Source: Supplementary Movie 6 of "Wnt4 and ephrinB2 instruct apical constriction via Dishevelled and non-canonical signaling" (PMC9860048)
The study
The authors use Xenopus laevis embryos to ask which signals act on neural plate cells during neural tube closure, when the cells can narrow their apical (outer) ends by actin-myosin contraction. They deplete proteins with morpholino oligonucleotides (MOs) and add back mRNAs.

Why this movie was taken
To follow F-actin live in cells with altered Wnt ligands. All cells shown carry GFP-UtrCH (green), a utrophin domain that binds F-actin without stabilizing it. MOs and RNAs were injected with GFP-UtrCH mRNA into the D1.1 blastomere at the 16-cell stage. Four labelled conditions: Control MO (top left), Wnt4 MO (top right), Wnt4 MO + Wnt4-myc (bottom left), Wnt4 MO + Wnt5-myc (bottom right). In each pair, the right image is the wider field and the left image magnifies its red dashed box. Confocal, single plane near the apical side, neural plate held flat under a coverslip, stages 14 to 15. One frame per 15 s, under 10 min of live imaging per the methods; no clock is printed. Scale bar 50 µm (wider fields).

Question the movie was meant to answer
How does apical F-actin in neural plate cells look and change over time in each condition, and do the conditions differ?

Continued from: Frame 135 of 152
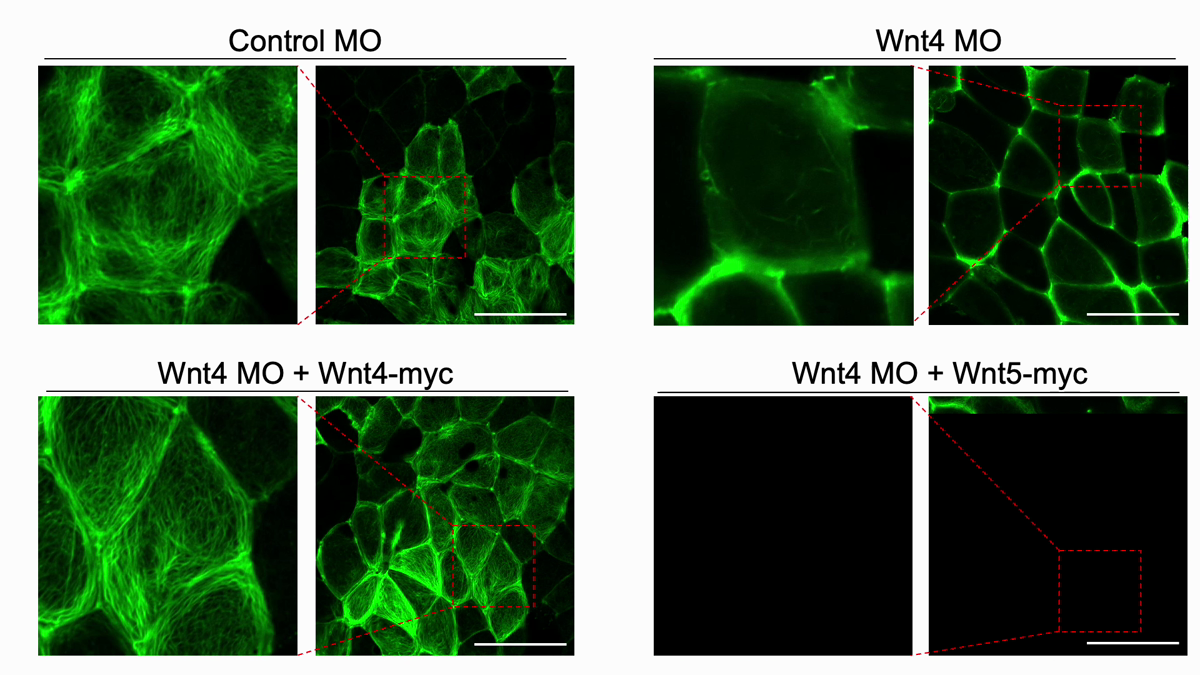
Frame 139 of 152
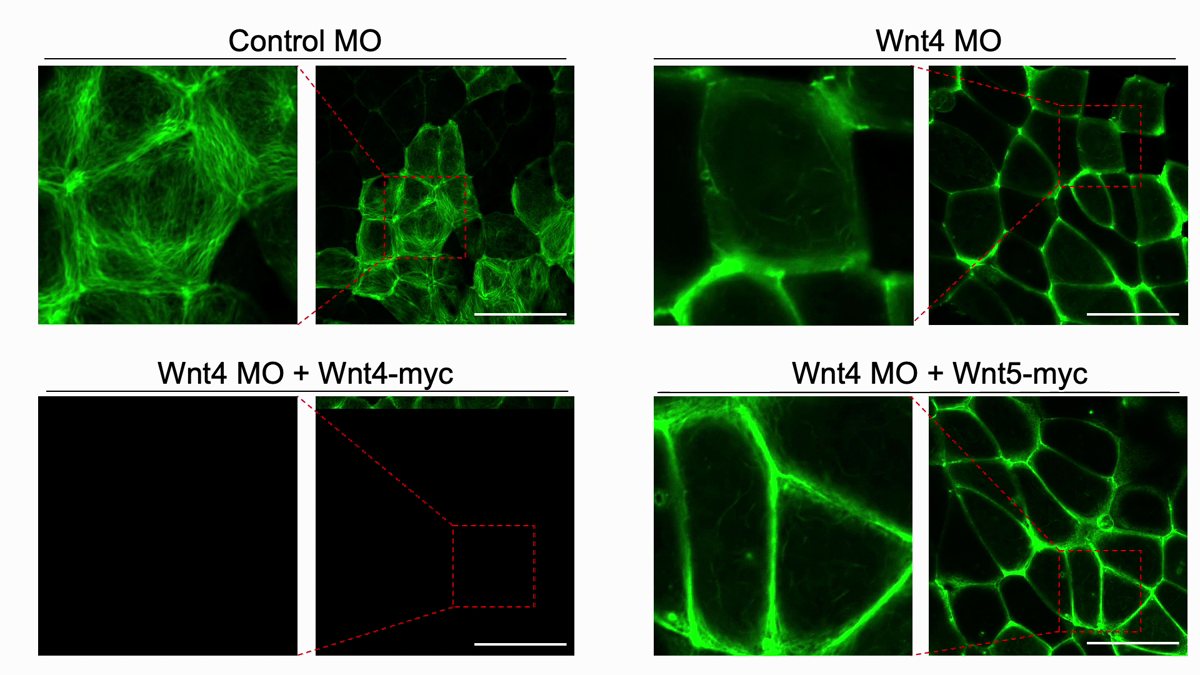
The control cells show about one acquisition step of change, probably 15 s, and their dense medial mesh shifts only slightly. Remodelling at that scale fits filament sliding or turnover without net gain or loss. The Wnt4-depleted cells likewise keep strong junctions and a few short, unlinked medial filaments, although these are probably replayed images.

The Wnt4-myc cells have not lost their actin: their last image is cut along a straight line, leaving only a thin strip of cells with labelled F-actin. Up to that cut they held a full medial mesh, with bundles still splaying from a vertex, so the rescue lasted as long as they can be followed.

The Wnt5-myc cells return whole all at once, which is again probably a restart rather than recovery. They show bright junctions and sparse medial filaments, including where junctions are thick, so strong junctional F-actin coexists with a missing mesh. This repeats the earlier result and adds no independent evidence on rescue.

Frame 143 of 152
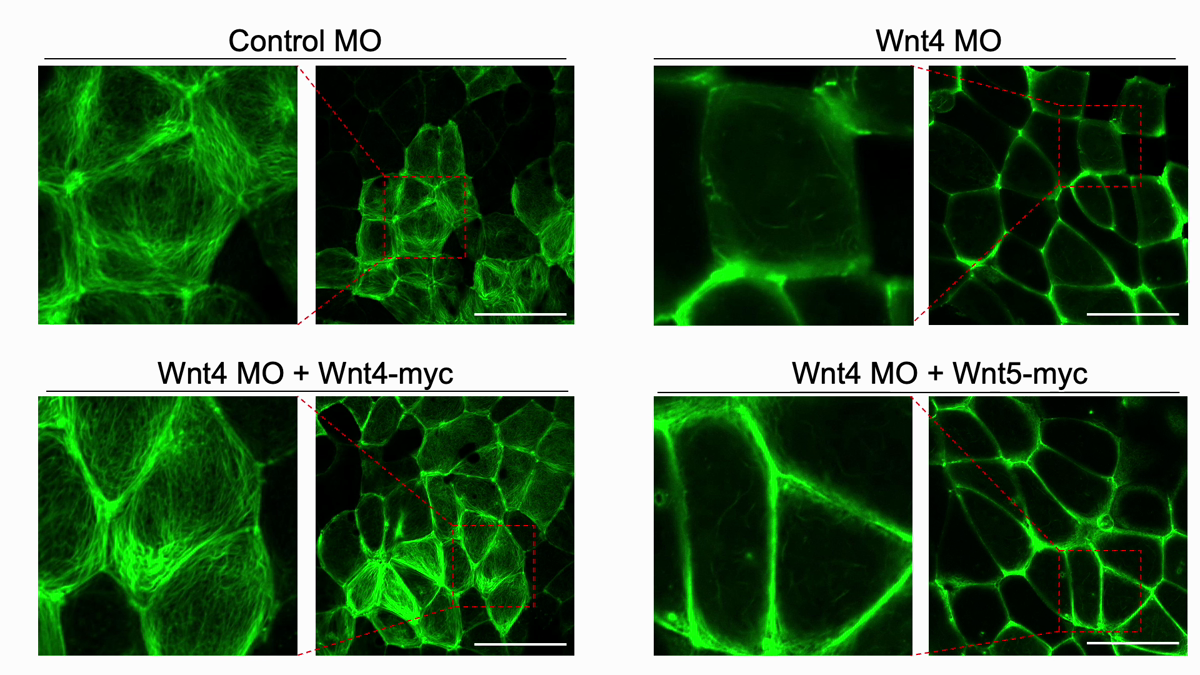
The Wnt4-myc cells have not rebuilt their actin here. The whole field returns at once, with junctions and a full medial mesh, and a compact, thick bundle sits beside the vertex again, as at the start, instead of the loosened fan that preceded the cut. A replay from the beginning explains this better than sudden reassembly and re-bundling. The rescue is therefore visible again, but this is not a second, independent rescue, nor evidence that the fan tightened again.

In the other conditions, F-actin changes only slightly. Control filaments shift within a mesh that remains far denser than in Wnt4-depleted cells, although the middle of the central cell has thinned a little over the last minute or so while filaments run more thickly around its edge. The band between two vertices persists. The Wnt4-depleted cell keeps a few short medial filaments that reposition without linking, and the Wnt5-myc cells keep strong junctions around sparse centres. Such small shifts fit local sliding or turnover, with no gain of medial actin. Apical outlines do not narrow clearly.

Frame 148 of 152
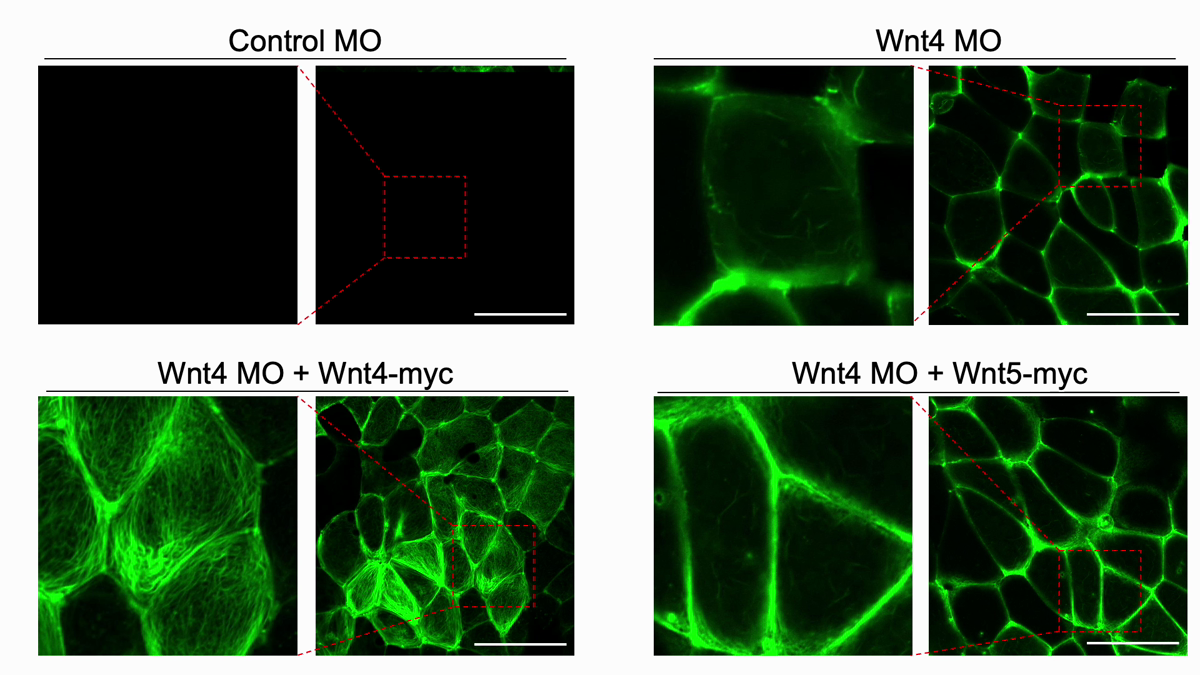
The control cells have not lost their apical actin: their last image was cut off during scanning, leaving only a thin strip of labelled cells at the far edge of the wider field. Real disassembly would not erase junctions and medial mesh together along one straight line across many cells. Just before the gap in this view, they still held a dense mesh and the band between two vertices, so the medial pool was maintained for as long as these cells can be followed.

In the Wnt4-depleted cell, short, curved medial filaments sharpen and shift, mostly in its lower half, but stay unlinked. A similar sharpening came early in the movie, which fits a replay, and a small focus change could contribute, so I would not read it as recovery. The Wnt4-myc cells keep their mesh and the thick bundle beside the vertex, while the Wnt5-myc cells keep strong junctions around sparse centres. None of the cells still visible narrows apically.

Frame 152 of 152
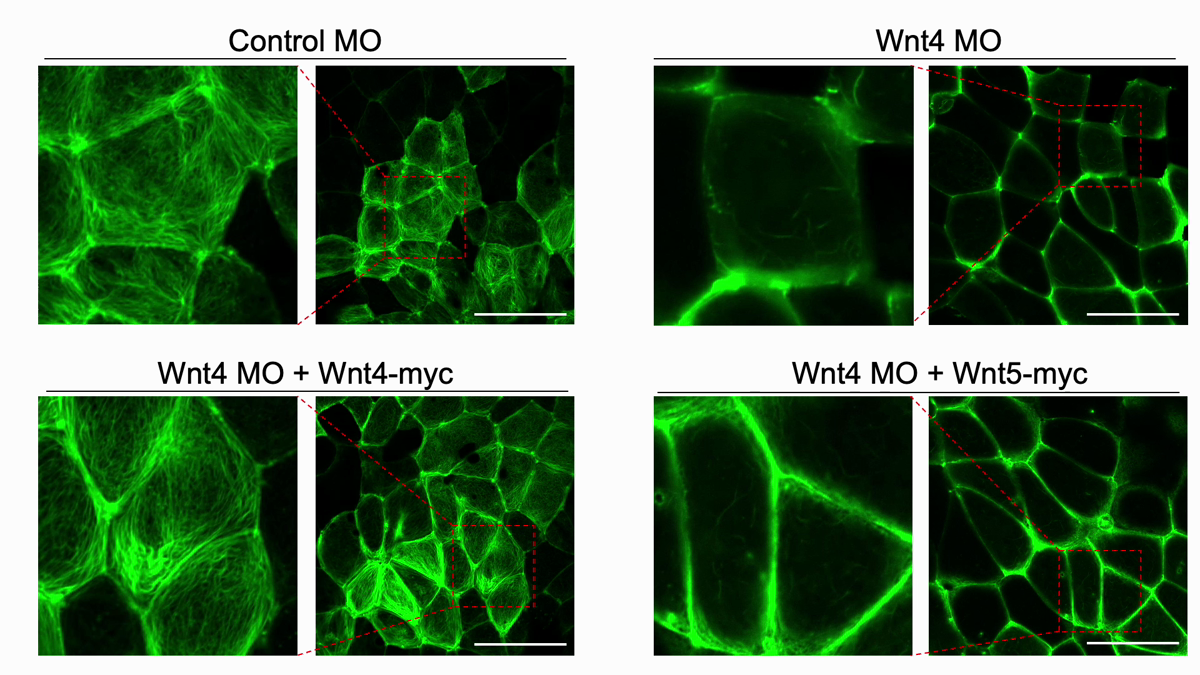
The control cells did not rebuild their apical actin: junctions and a full medial mesh return across every labelled cell in a single step. Filaments again gather at vertices, with the band joining two of them, exactly as at the start, so this is a replay, as in the other conditions.

Elsewhere the cells change by about one acquisition step, 15 s. Wnt4-depleted and Wnt5-myc cells keep strong junctions around a few unlinked medial filaments, while Wnt4-myc cells keep their mesh and thick bundle.

Across the movie, filaments rearrange in every condition. Medial F-actin drifts moderately in the dense cells, rising and falling in the central Wnt4-myc cell and thinning late in the central control cell, but no magnified cell crosses between a dense mesh and a sparse centre. Wnt4 thus appears necessary for a dense medioapical network, more than for junctional actin, and Wnt5-myc does not replace it here. Whether Wnt4 promotes filament assembly, stability or crosslinking remains open, as does whether Wnt5-myc was active. Apical areas stayed mostly within about 10%, but minutes under a coverslip cannot test constriction, and only one field represents each condition.

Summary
Neural plate cells carry two linked apical actin pools: a junctional belt and a medioapical mesh on which myosin can pull. Images update every four to five movie frames, one 15 s acquisition each. From the start, the magnified control cell held a dense mesh, while Wnt4-depleted cells kept junctional F-actin around a few short filaments. Wnt4-myc restored the mesh in many cells; Wnt5-myc did not. By about 3.25 min (frame 57), control filaments had curved into a ring-like mesh and the Wnt4-myc bundle beside a vertex had spread out. In Wnt5-myc cells, one junction swelled, peaking at 2 min (frame 35), and a second peaked near 4.25 min (frame 74), without medial recovery. By about 6.75 min (frame 119), Wnt4-myc F-actin was gathering at vertices as the bundle dispersed. The Wnt4 MO field dimmed throughout, apart from a jump across all cells at frame 78, so its brightness changes mainly reflect imaging. Each condition then cut off along a straight line, after about 7.5 min (Wnt4 MO) to 8.5 min (control), and restarted from its first image: replay, not recovery. Apical areas stayed mostly within about 10%.

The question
The movie answers this clearly for the magnified cells, and partly as a general result. Control and Wnt4-myc cells keep a dense, rearranging medioapical mesh, with F-actin in the centre at about 0.6 to 0.9 of edge level, whereas Wnt4 MO and Wnt5-myc cells keep strong junctions around sparse, unlinked filaments (frames 1, 57, 119). All four remodel, but no magnified cell switches state. Wnt4 appears necessary for the mesh and Wnt5-myc does not replace it here. Control cells vary in the wider field, and the dimmest centres overlap with Wnt4 MO cells in brightness, so the mesh itself is the better criterion. Replayed images (Wnt4 MO from frame 135, Wnt5-myc from 139, Wnt4-myc from 143, control from 152) add no independent evidence. One field per condition, a drifting and dimming Wnt4 MO field, possible focus differences and unshown Wnt5-myc activity limit this. Constriction and force are not tested.

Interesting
First, Wnt4-myc bundles converge on shared vertices in a rosette-like cluster (wider field, frames 1 to 119), stronger than in neighbouring cells. Uneven Wnt4-myc dose or local tension could cause this; the pattern is clear, its cause uncertain. Test by staining myc and phospho-myosin, and by laser-cutting bundles.

Second, the Wnt4-myc bundle beside a vertex loosens over minutes while the mesh persists (frames 1, 57, 119). The neighbouring vertex disperses, then partly re-forms, and a new bright bar builds at the opposite vertex (frames 100 to 135). Actin may shift from medial bundle to cell edge, so bundling may be controlled separately from mesh abundance. I am fairly confident of the sequence, less of the mechanism. Test with myosin and alpha-actinin reporters in z-stacks, plus acute ROCK inhibition.

Third, Wnt5-myc junctions show local F-actin pulses: one rises almost threefold and subsides over about 5 min, and a neighbour follows (peaks at frames 35 and 74), while the field stays steady. This could be a Rho-driven junctional response, or Wnt5 may act there, but the same pulses may occur without it. Confidence in the pulses is fair, in the cause low, because junctions may tilt. Test with an active-Rho reporter, z-stacks, and Wnt4 MO cells with and without Wnt5-myc.

